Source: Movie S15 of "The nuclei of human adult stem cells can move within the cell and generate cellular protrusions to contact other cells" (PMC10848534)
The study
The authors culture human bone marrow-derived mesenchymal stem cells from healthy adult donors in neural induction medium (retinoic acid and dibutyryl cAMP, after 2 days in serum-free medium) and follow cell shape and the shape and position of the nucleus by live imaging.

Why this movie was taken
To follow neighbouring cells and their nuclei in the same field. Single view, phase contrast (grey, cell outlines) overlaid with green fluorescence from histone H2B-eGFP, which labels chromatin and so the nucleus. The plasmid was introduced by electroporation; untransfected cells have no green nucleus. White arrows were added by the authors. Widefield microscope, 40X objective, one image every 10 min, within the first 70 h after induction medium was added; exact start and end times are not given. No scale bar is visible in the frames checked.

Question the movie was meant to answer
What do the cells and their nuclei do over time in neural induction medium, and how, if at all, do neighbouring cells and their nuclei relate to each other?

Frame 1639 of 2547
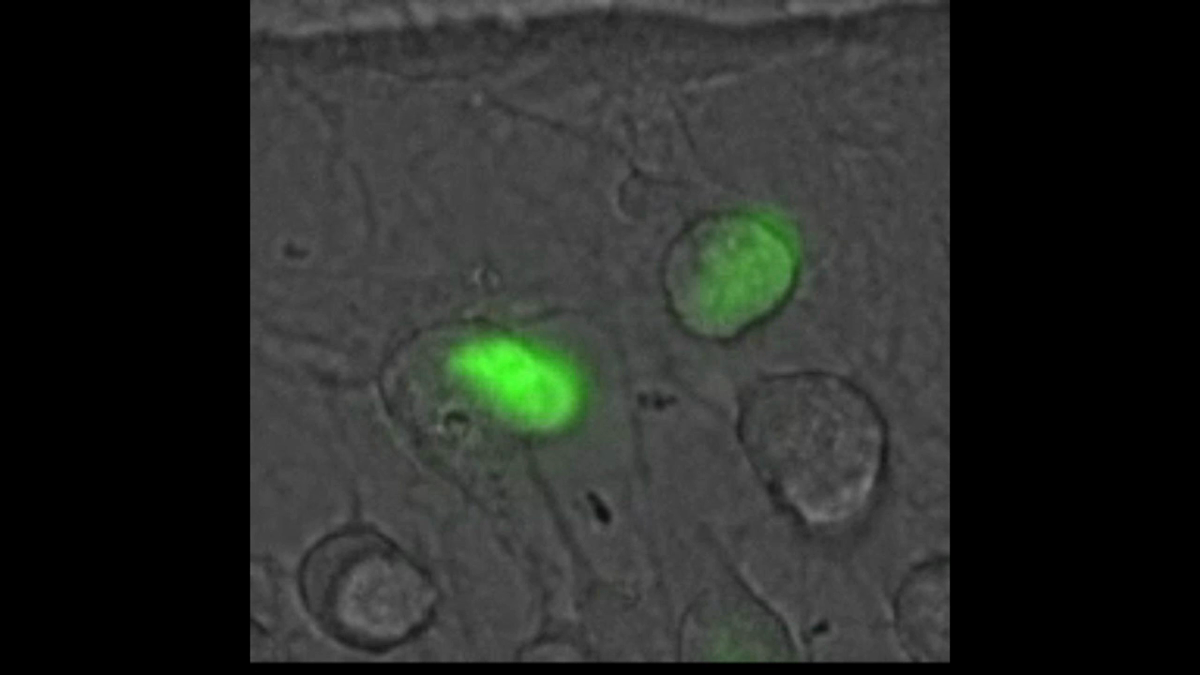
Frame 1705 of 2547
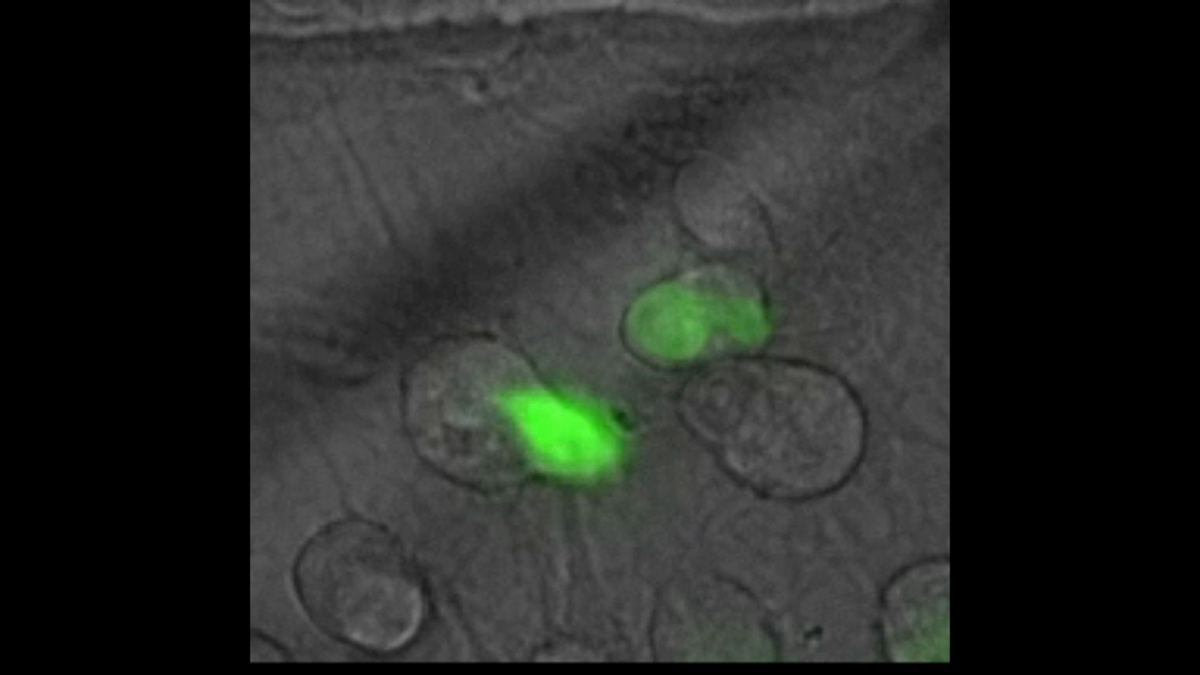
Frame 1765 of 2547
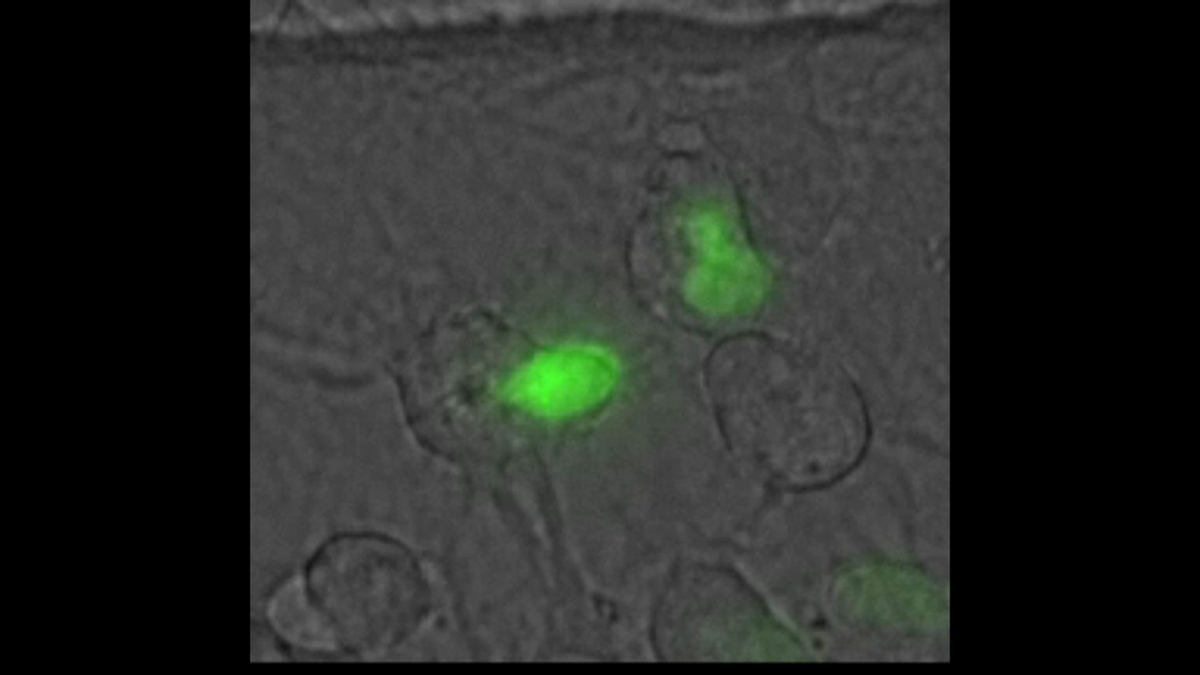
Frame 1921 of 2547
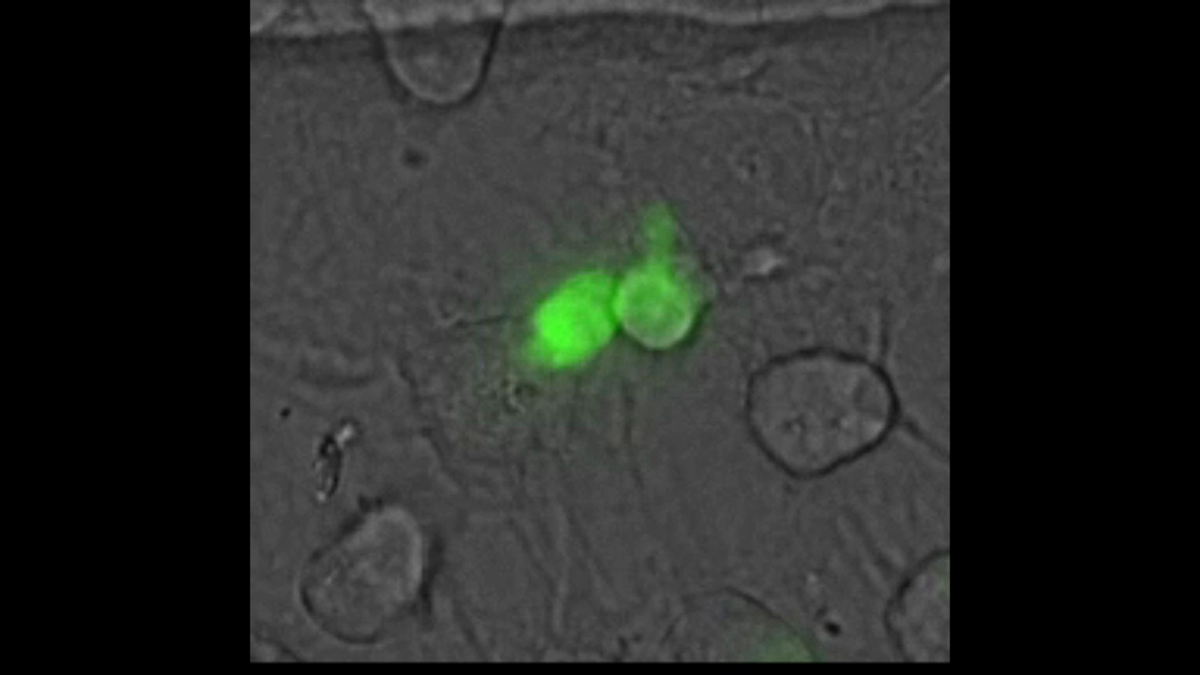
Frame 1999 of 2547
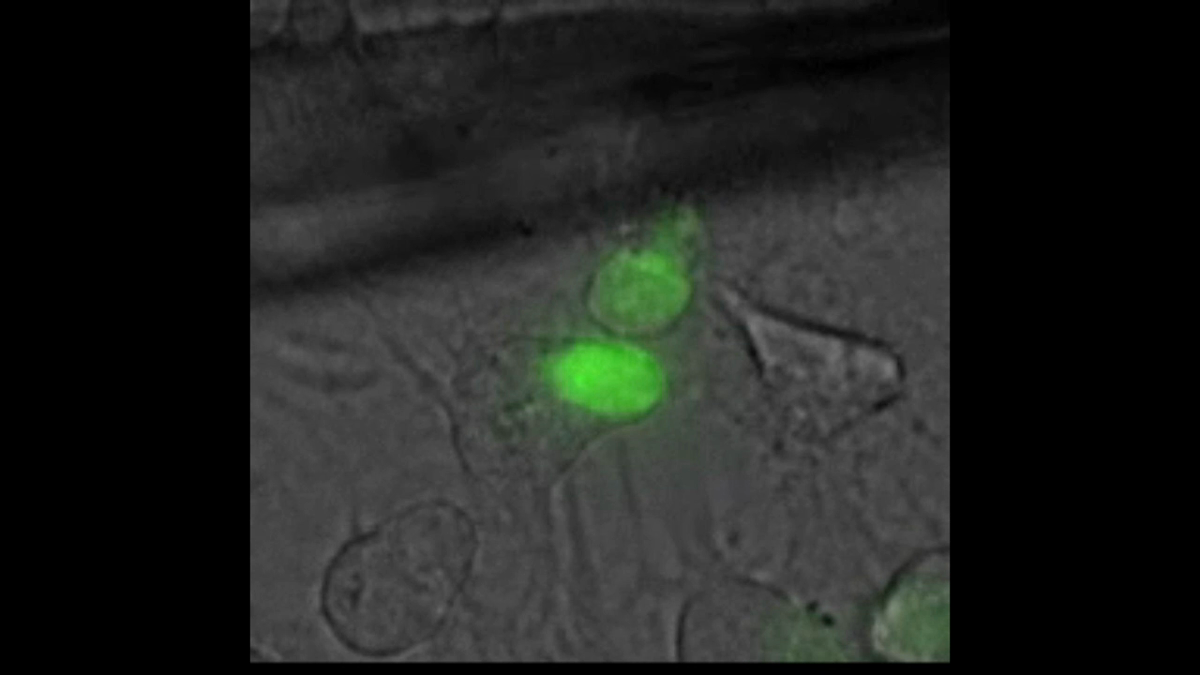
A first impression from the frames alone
The nucleus swings back and forth like a pendulum around a cell body that hardly travels. Seen: the granular body stays in nearly the same place from about 437 to 2545, while the nucleus visits its top (799), the pole away from the neighbour (1382-1454) and the side facing the neighbour (1585 on). After 1639 the nucleus reverses repeatedly within one arc: away from the neighbour near 1672, toward it near 1890, away near 2245, toward it near 2399-2419, away at 2545. Its tapered end stays toward the granules each time. The notes treat each swing separately, but the sampled frames together suggest a slow, irregular oscillation, with successive same-side positions roughly 7-13 h apart. Inference: the nucleus may hang from a fixed organelle or centrosome hub and be driven by alternating cortical or motor forces. The apparent approaches to the neighbour could then be one phase of a self-generated swing rather than attraction.

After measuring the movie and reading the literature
Nucleus wanders to and fro around its cell
In one rounded human stem cell the nucleus bulges from one side and swings up and down over many hours, but two irregular swings cannot be told from aimless wandering, and in two sister movies the nucleus instead circles its cell in one direction.

When these bone-marrow stem cells round up, the nucleus leaves the centre and bulges from the edge. The first reader proposed that one such nucleus swings like a pendulum about a fixed hub, so that its meetings with the neighbour are one end of the swing. The deciding tests, labelling or disturbing the centrosome and motors and watching isolated cells, cannot be run here.

What is seen, in one cell: 339 images cover about 56.5 h, matching Fig. 7. In the last 20 h the nucleus is low near 37.8 h, high near 42.8 h, low near 49.8 h, high near 54.2 h and low again at the end. These two maxima and two minima survive error in the body centre, although the nuclear long axis adds a smaller turn. The narrow inner end moves less than the outer end.

The rest of the picture is weaker. The body centre ranges over 9.5 by 7 um, more than half its width, and shifts sideways with the nucleus. The earlier change of side was a passage across the top of a rounded body, not a swing along its rim.

A rhythm is not shown. No peak exceeds two noise models (p=0.23 and 0.71), and turning has no net direction. But the test catches regular 6 or 9 h swings and is nearly blind at 11 h, the spacing seen. A slow irregular oscillation is therefore unproven, not disproved.

Of two sister cells tracked, neither swings in an arc. Both turn clockwise past a full circle, about 1.9 and 1.1 turns, while body projections stay in place. This counts against a general pendulum. It also counts against calling all nuclear motion in these cells random: unbiased wandering is rejected in both (p=0.001 and 0.013). My wandering description is limited to the one cell in this movie.

The neighbour argument is undecided. The nuclear angle does not follow the neighbour's bearing, so attraction is not shown. In the one main approach measured, the neighbour's nucleus travelled farther than this one, so a self-generated swing alone does not explain the contact.

Hub, centrosome and motors remain untested. A quieter inner end is expected whenever a long nucleus is partly held in a round body. The authors already report nuclei moving about stationary bodies and mention oscillation; their 2022 paper describes nuclei moving rapidly around the cell. Dynein-dependent nuclear oscillation is known in confined glioma cells. What is new is only a timed track of one cell.

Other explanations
1) Self-generated slow oscillation about a hub (about 15%). For: 2 maxima and 2 minima spaced 11.4 and 12.0 h; quieter inner end. Against: not distinguished from noise; 0 of 2 sister cells swing in an arc. A quieter inner end is also expected if an elongated nucleus is partly held in the neck of a round body, so it does not show a hub.

2) Steering by the neighbour (about 10%). For: nucleus on the neighbour's half for about the last 20 h; close contact around frames 1906-1996. Against: angle does not track neighbour bearing (r=0.22, circular-shift p=0.27; 1-h changes r=-0.09, p=0.64), and the nucleus leaves by about 12 um at the end while the neighbour nucleus moves <0.5 um. The reader's reverse claim also fails to account for the main approach alone: over images 240-253 the neighbour nucleus moved about 7.4 um and this one about 4.7 um (1 approach).

3) Directed circling, as in S4 and S5, cut short here (about 5%). Against: no net direction in this cell, late p=0.25, from image 100 p=0.53.

4) Whole-cell rotation or crawling (about 5%). The body does shift with the nucleus in x, but relative angle still spans about 90 deg. In S4/S5 and Fig. S3 projections stay fixed while nuclei move.

Imaging artefact: not a credible cause of the reversals (little drift, jitter test). One focal plane leaves the over-the-top crossing unresolved in z.

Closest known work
PMC9712539 (nearest; same group, 2022; opened in checks, videos not seen): same cell type; nuclei make transient protrusions, and kidney-shaped nuclei 'move rapidly around the cell'. Left over here: only the timing and angle measurements of one cell. PMC10848534 (source, opened): same cell; reports repositioning, no timing analysis. PMC3972233 (opened, keyword passages): glioma cells confined to lines show oscillating nuclei (C6) or whole cells (U87); dynein needed in C6, and data argue against force acting directly through the centrosome. Differs: elongated cells, linear motion, many cells, defined oscillation criteria. Seven searches returned no pendulum-like nucleus about a hub in rounded mesenchymal cells; this is a title-and-abstract search only.

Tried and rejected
Periodicity against AR(1) and random-walk nulls: not significant; synthetic controls show little power near 4 and 11 h. Nuclear long-axis direction as a body-independent angle: also aperiodic, but it adds a minimum near frame 2116 and a small maximum near 2171, so it does not fully reproduce the two-swing count. Neighbour coupling: none detected. Phase relation to rounding, using nuclear radius as proxy: from image 100 hourly turning is larger when the nucleus is near the centre (rho=-0.34, p=0.03), but this vanishes for arc length (rho=-0.07, p=0.67) and within about the last 19 h (rho=-0.08, p=0.75), so it is geometric. Random wandering as a rule for all these cells: rejected by S4 and S5. S4/S5 angles use a circle fitted to the nuclear path, not the body outline; net turns change by under 8 deg when that centre is shifted by 6 px. S5 has one jump near frame 115 as the nucleus crosses near the centre.

